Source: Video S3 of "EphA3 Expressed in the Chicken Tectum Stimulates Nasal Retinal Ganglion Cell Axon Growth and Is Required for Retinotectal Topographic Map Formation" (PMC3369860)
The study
The authors test how the extracellular domain of EphA3, a receptor graded along the chicken optic tectum, affects axons of retinal ganglion cells from the nasal and temporal retina, in culture and in the embryo.

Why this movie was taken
It belongs to time-lapse co-cultures of retinal explants with HEK293 cells. Here the explant is temporal retina from chick embryos (about day 7), and the HEK293 cells stably express EphA3 lacking its cytoplasmic domain, fused to EGFP (EphA3ΔC-EGFP). Companion movies show nasal axons with these cells or with control cells expressing membrane-targeted EGFP. The substrate was poly-L-lysine and laminin; filming began about 12 h after co-culture started. Imaging is phase contrast in greyscale, so EGFP is not displayed. One image every 3 min, 471 min in total. The same sequence is presented successively: unmarked, with a circle around the growth cone, then with the circle and darkened surroundings. So time restarts at each run. No clock or scale bar is evident.

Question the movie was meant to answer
How does a temporal growth cone behave when it contacts an EphA3ΔC-EGFP-expressing cell?

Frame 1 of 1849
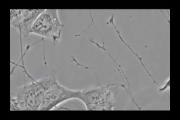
Retinal ganglion cell axons from temporal retina are growing among spread HEK293 cells, which phase contrast shows as broad, flat cells with dark nucleoli. Each axon is led by a growth cone, whose actin-rich filopodia sample the surroundings while microtubules advance behind and consolidate the shaft. Laminin supports growth by engaging integrins, and contact with another cell adds local cues that can favour advance, pausing, turning or collapse.

The cue here is the EphA3 ectodomain. Without its cytoplasmic domain it cannot signal normally into the HEK cell, but it can still bind ephrin-As on axons and may trigger reverse signalling there. In chick, ephrin-A is higher in nasal than temporal axons, and tectal EphA3 is highest rostrally, where temporal axons terminate. The experiment therefore asks what a temporal growth cone does on meeting this ectodomain.

At present several growth cones lie on open laminin, with slender tips and short filopodia, on thin shafts dotted with varicosities that probably hold organelles or cargo. Those in the central gap point toward the upper HEK cell, so their explant probably lies behind them. Other neurites already touch or cross HEK cells, but a single frame cannot show whether they are advancing, stalled or retracting.

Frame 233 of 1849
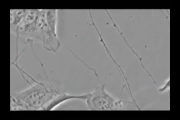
The central temporal growth cone has crossed the gap and made contact with the upper HEK cell, and it has not pulled away. It reached the cell's corner early in the interval and stayed there while its shaft straightened and thinned, perhaps under tension. The HEK lamella meanwhile spread around the contact, so whether the tip has stalled at the margin or climbed onto the cell is unclear. Sustained contact argues against strong repulsion here; low ephrin-A on temporal axons could explain weak reverse signalling, though this movie alone cannot show that.

The two axons to the right advanced past the cell and out of view, the nearer one apparently bundling with a neighbour. A side branch of this bundle touched the HEK margin in two bouts, within the first half hour and again from about 1¾ to 2¾ h, then withdrew to a stub, so not every contact is stable. To the left, a compact neurite tip or junction lost its link to the same cell, then regained it, partly because the lamella advanced toward it.

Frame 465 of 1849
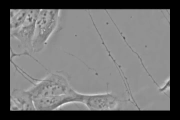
The central temporal growth cone probably keeps its hold on the upper HEK cell while the axon behind it thins toward the limit of visibility. A dense tip sits on the HEK margin throughout and shifts with it as the lamella pulls back from the gap. The axon leads almost into this tip for the first half of the interval and can be followed most of the way there until about half an hour before the end. After that the visible thread stops short of the cell and bows, as if tension had fallen, with a prominent varicosity near its bend. This looks unlike collapse: adhesion seems to hold the tip while the membrane under it moves. A detached tip left on the cell, or local axon degeneration, would look similar.

The neighbouring axon's side branch grows out again from its stub, to or close to the HEK margin, then breaks up and disappears, so it again fails to hold. To the left, the compact tip or junction at the HEK border moved away along its link to neighbouring neurites, while a kink stayed briefly anchored to the HEK edge. That mobility suggests a growth cone favouring axon–axon adhesion over climbing the cell, although local repulsion could also redirect it. The long axons on laminin persist with shifting varicosities, so axon loss is not general.

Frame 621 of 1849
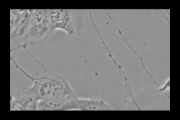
The central temporal axon now swings with the upper HEK cell, which suggests that its tip is still held there. The HEK lamella first draws back, and for roughly 25 minutes the dense tip cannot be told from it. The lamella then spreads toward the long axons, and a dense tip reappears and travels the same way. The visible thread turns by about 20° around its kink and ends within a few degrees of the tip's direction, having lost its earlier bow. A freed, retracting axon would not be expected to follow the cell like this. The span from kink to tip shortens by about a fifth without going slack, so the axon probably takes up length, perhaps by actomyosin pulling. Swellings slide along the thread and, late on, back toward the prominent varicosity, which stays in place; they may carry membrane or cargo. The last stretch between the outermost swelling and the HEK cell is too faint to see, so late detachment is not excluded.

To the left, the compact junction regained thin links to the HEK margin, lost them, then touched again as it moved toward the cell, weakening the idea that it avoids HEK contact. Two neurites below it zipped into one strand, showing axon–axon adhesion. The long axons on laminin remain intact.

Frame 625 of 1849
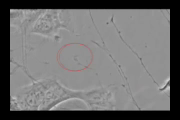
The culture is back at the start of filming: the sequence has begun its second run, so the apparent jump of the central temporal axon and the changed HEK cell shapes are not biological events. The circle now identifies that central axon's growth cone as the one under study. It is again on open laminin, a small hooked tip on a short visible shaft, with a clear gap before the upper EphA3ΔC-EGFP cell; faint traces of the run's last image may still overlap it.

Setting this start against the end of the first run shows the outcome. The central growth cone began in the open gap, and its probable tip finished on the HEK cell, with a faint axon still pointing at it. The two axons to the right, whose growth cones are again visible here, extended out of view over the same period. Laminin therefore supported growth throughout, and the central axon halted only where it met the HEK cell, though a contact-dependent cause remains unproven.

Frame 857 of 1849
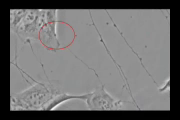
The circled temporal growth cone is holding its contact with the EphA3ΔC-EGFP cell. This is the same stretch as the first contact, replayed, not a second encounter. It crossed the laminin quickly, reaching the HEK corner within about the first half hour, then stayed at the margin for the remaining two hours or so, neither collapsing nor withdrawing. The circle places it where the HEK lamella spreads and ruffles, so cell and growth cone probably overlap, though which lies on top is unresolved. Forward growth stalled while adhesion held, consistent with weak ephrin-A reverse signalling. The distal shaft thinned but runs nearly straight to the margin, bending only near a varicosity further back, so some tension along it remains plausible.

To the left, the compact structure now looks like a growth cone on its own axon, not a junction. It spread, compacted, re-spread and compacted again, ending against the HEK border: probably cycles of partial collapse and recovery rather than lasting repulsion.

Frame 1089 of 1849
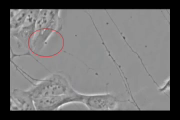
The circled temporal growth cone probably stays on the EphA3ΔC-EGFP cell for much of this replayed interval while its axon thins behind it. A thread still leads to the HEK margin for roughly the first half, then becomes unresolvable near the contact, leaving a faint shaft ending short of the cell. The circle, however, follows a dense spot that remains on the margin and shifts with it as the HEK cell pulls back its ruffled, spiky lamella. If that spot is the growth cone, strong adhesion is carrying it with the membrane. The missing stretch of axon may simply be too thin to see, though a detached remnant or HEK structure would look similar. Sustained binding without advance fits ephrin-A–EphA3 adhesion with little repulsion, but also other cell–cell adhesion.

To the left, the uncircled growth cone swung away along neighbouring neurites while its shaft stayed bent at the HEK edge, so it relocated without its axon leaving the cell.

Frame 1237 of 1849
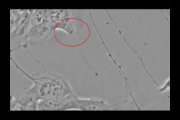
The circled temporal growth cone most likely stays attached to the EphA3ΔC-EGFP cell to the end of the recording, in this replay of the first run's last two hours. The HEK lamella retracts, hiding the dense spot for roughly 25 minutes, then spreads toward the long axons, and the spot reappears and travels with it. The faint axon segment beyond the large varicosity swings around its kink, repeatedly pointing at the spot's new position. That alignment suggests a taut, nearly invisible thread still joining them. The visible end of the axon shifts mainly because the axon is pulled sideways and swellings slide along it, probably redistributed cargo or membrane. A small particle comes to lie beside the spot, so the spot alone is weak evidence; the thread's direction is stronger.

Durable adhesion without collapse or clear advance fits low ephrin-A reverse signalling in temporal axons, possibly with ephrin-A–EphA3 binding as part of the grip, but other adhesion molecules could hold it equally well.

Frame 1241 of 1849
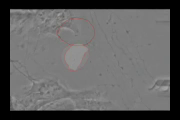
The culture is back at the start of filming for a third showing, now with everything outside the circle darkened, so no new biological event has occurred. The last image of the previous run is still mixed into this one, and the doubled, displaced outlines of cells, axons and debris come from that mixing, not from growth or movement.

The overlap places the start and end of the temporal growth cone's path together: it begins as a small tip on open laminin, and the tracking ends at the upper HEK margin, beside the dense spot. If that spot is the growth cone, it crossed the gap and kept its hold on the EphA3ΔC-EGFP cell. Weak repulsion from the ectodomain still fits, but what binds the growth cone remains unknown.

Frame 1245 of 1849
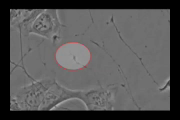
No new growth has occurred: the third showing is now clear of the previous run's image, and the temporal growth cone is again at its starting point, before contact. It has a compact body on laminin, with a very fine process, probably a filopodium, reaching toward the upper EphA3ΔC-EGFP cell but ending short of it. Its shaft bends away behind it, so its approach begins without visible HEK contact.

This view also shows why a dense spot alone cannot prove attachment. The HEK cell's near corner already carries a dark body before the growth cone arrives, and a neighbouring axon's beaded side branch passes a small particle on the laminin, close to where the tracking ended in the previous run. Lasting attachment therefore rests on following the tip from its arrival, on the circle's tracking and on the later alignment of the axon, and remains probable rather than shown.

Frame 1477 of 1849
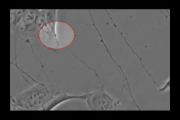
The temporal growth cone reaches the EphA3ΔC-EGFP cell early in this replayed three-hour stretch and keeps its grip without obvious collapse or withdrawal. Within about half an hour it crosses the laminin to the HEK corner. It then advances little more and stays as a compact, dense tip while the lamella spreads and ruffles around it.

The axon leads straight into this tip through most of the interval, and early on the tip is distinct from the dark body at the HEK corner. Both points support reading the dense spot at the margin as the growth cone over this period. By the end, the last stretch of axon is fainter and bent, as if the moving lamella were tugging it.

Holding without advancing suggests adhesion strong enough to anchor the tip, with any repulsive ephrin-A signalling too weak to detach it. A neighbouring axon's side branch touches the same margin twice and lets go both times, so sustained contact is not universal here.

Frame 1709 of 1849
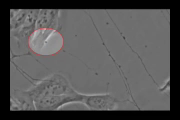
The temporal growth cone probably keeps its hold on the EphA3ΔC-EGFP cell through this replayed stretch of nearly three hours, riding with the HEK margin rather than growing over it. The lamella first stays ruffled and extends spikes. It then withdraws them and becomes smoother as its edge tilts and recedes, and the dense tip shifts with that edge while staying compact. Midway, the axon can still be traced almost to the tip, which supports its identity as the growth cone. By the end only a faint shaft is visible, with a swelling near the margin, and it points roughly toward the tip; physical continuity is therefore inferred, and local axon degeneration remains possible.

Adhesion apparently resists the shifting membrane, but engages too little traction for advance. Low ephrin-A in temporal axons could explain the absence of obvious collapse. The uncircled axon nearby again relocates its tip toward neighbouring neurites while its bent shaft remains at the HEK border.

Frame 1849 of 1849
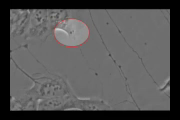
The temporal growth cone probably stays attached to the EphA3ΔC-EGFP cell through this replayed last stretch of roughly 1¾ hours, without obvious collapse. The HEK lamella first draws back and the dense tip is briefly unresolvable. The lamella then re-spreads toward the long axons, and a tip reappears and shifts the same way. The faint axon swings around its kink to keep pointing at it, which supports a persisting link, though continuity is inferred.

The lamella's thin edge later extends past the tip, which now lies within the cell's footprint, above or below it. A particle resting on laminin stays still until the lamella reaches it, then moves back toward the tip, perhaps by actin retrograde flow, and is not part of the growth cone.

Overall, contact produced durable holding with little independent advance. Weak ephrin-A reverse signalling fits, but a temporal axon meeting cells without the EphA3 ectodomain would be needed to show whether EphA3 contributes to adhesion or to the halt.

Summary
Temporal retinal axons extend over laminin behind actin-rich growth cones, and can meet HEK293 cells displaying the EphA3 ectodomain, which could bind axonal ephrin-As. The three showings replay one recording. At 0 min the studied growth cone lies on open laminin. It reaches the upper HEK cell within about 30 min, then advances little and shows no obvious collapse. The HEK lamella spreads and ruffles around it until about 3 h. From about 3 to 6 h the lamella withdraws its spikes and recedes, and the compact tip probably shifts with it while the trailing axon becomes barely resolvable and bows. From about 6 h to 471 min the lamella retracts, hiding the tip for roughly 25 min, and re-spreads toward the long axons. The tip reappears, later within its footprint, and the faint axon turns by about 20° to point at it. Neighbouring axons on laminin extend out of view, so growth was supported throughout.

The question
The temporal growth cone approaches, contacts and probably holds the EphA3ΔC-EGFP cell for more than seven hours, with little independent advance and no obvious collapse. The movie answers partly. Frame 1245 shows the tip before contact; the stretch to frame 1477 shows arrival and holding most clearly. Frames 1089, 1709 and 1849 support later attachment, but axon continuity is inferred, so late detachment or degeneration is not excluded. Weak ephrin-A reverse signalling could explain holding without repulsion, as could EphA3-independent adhesion. The halt could instead be a mild stop response: in other work, nasal chick axons stop at the border of printed EphA3 [PMC5517148]. Both companion movies follow nasal axons, one growing along EphA3ΔC-EGFP cells and one touching and leaving a control cell. One temporal growth cone, without a temporal control, cannot show that EphA3 causes this behaviour.

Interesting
1. The HEK lamella appears to tow the growth cone, while the distal axon swings around a kink near a varicosity that stays put (frames 1089, 1849). The span between kink and tip shortens by about a fifth over the last part without going slack. The kink may be anchored to laminin, and target-cell motility may load the axon. Moderately sure. Test with membrane-labelled axons, traction-force imaging, and HEK cells with lamellipodia blocked by Arp2/3 inhibition.

2. The uncircled growth cone on the left spreads and compacts repeatedly, then relocates along neighbouring neurites while its shaft remains bent at the HEK border. Growth cone and shaft may adhere differently, with axon–axon adhesion guiding the tip. The movement is fairly certain, the mechanism is not. Test with L1/NgCAM-blocking antibodies and actin reporters.

3. A neighbouring axon's side branch touches the same HEK margin twice in the first three hours, approaches it again at about 4½ h, and each time lets go, while the main growth cone holds. Branches may differ in ephrin-A, adhesion or cytoskeletal support, or this may be chance. The repeated touching is fairly clear, the reason is not, and all bouts come from one branch site. Test by scoring many contacts with labelled surface ephrin-A, using control and EphA3ΔC cells.

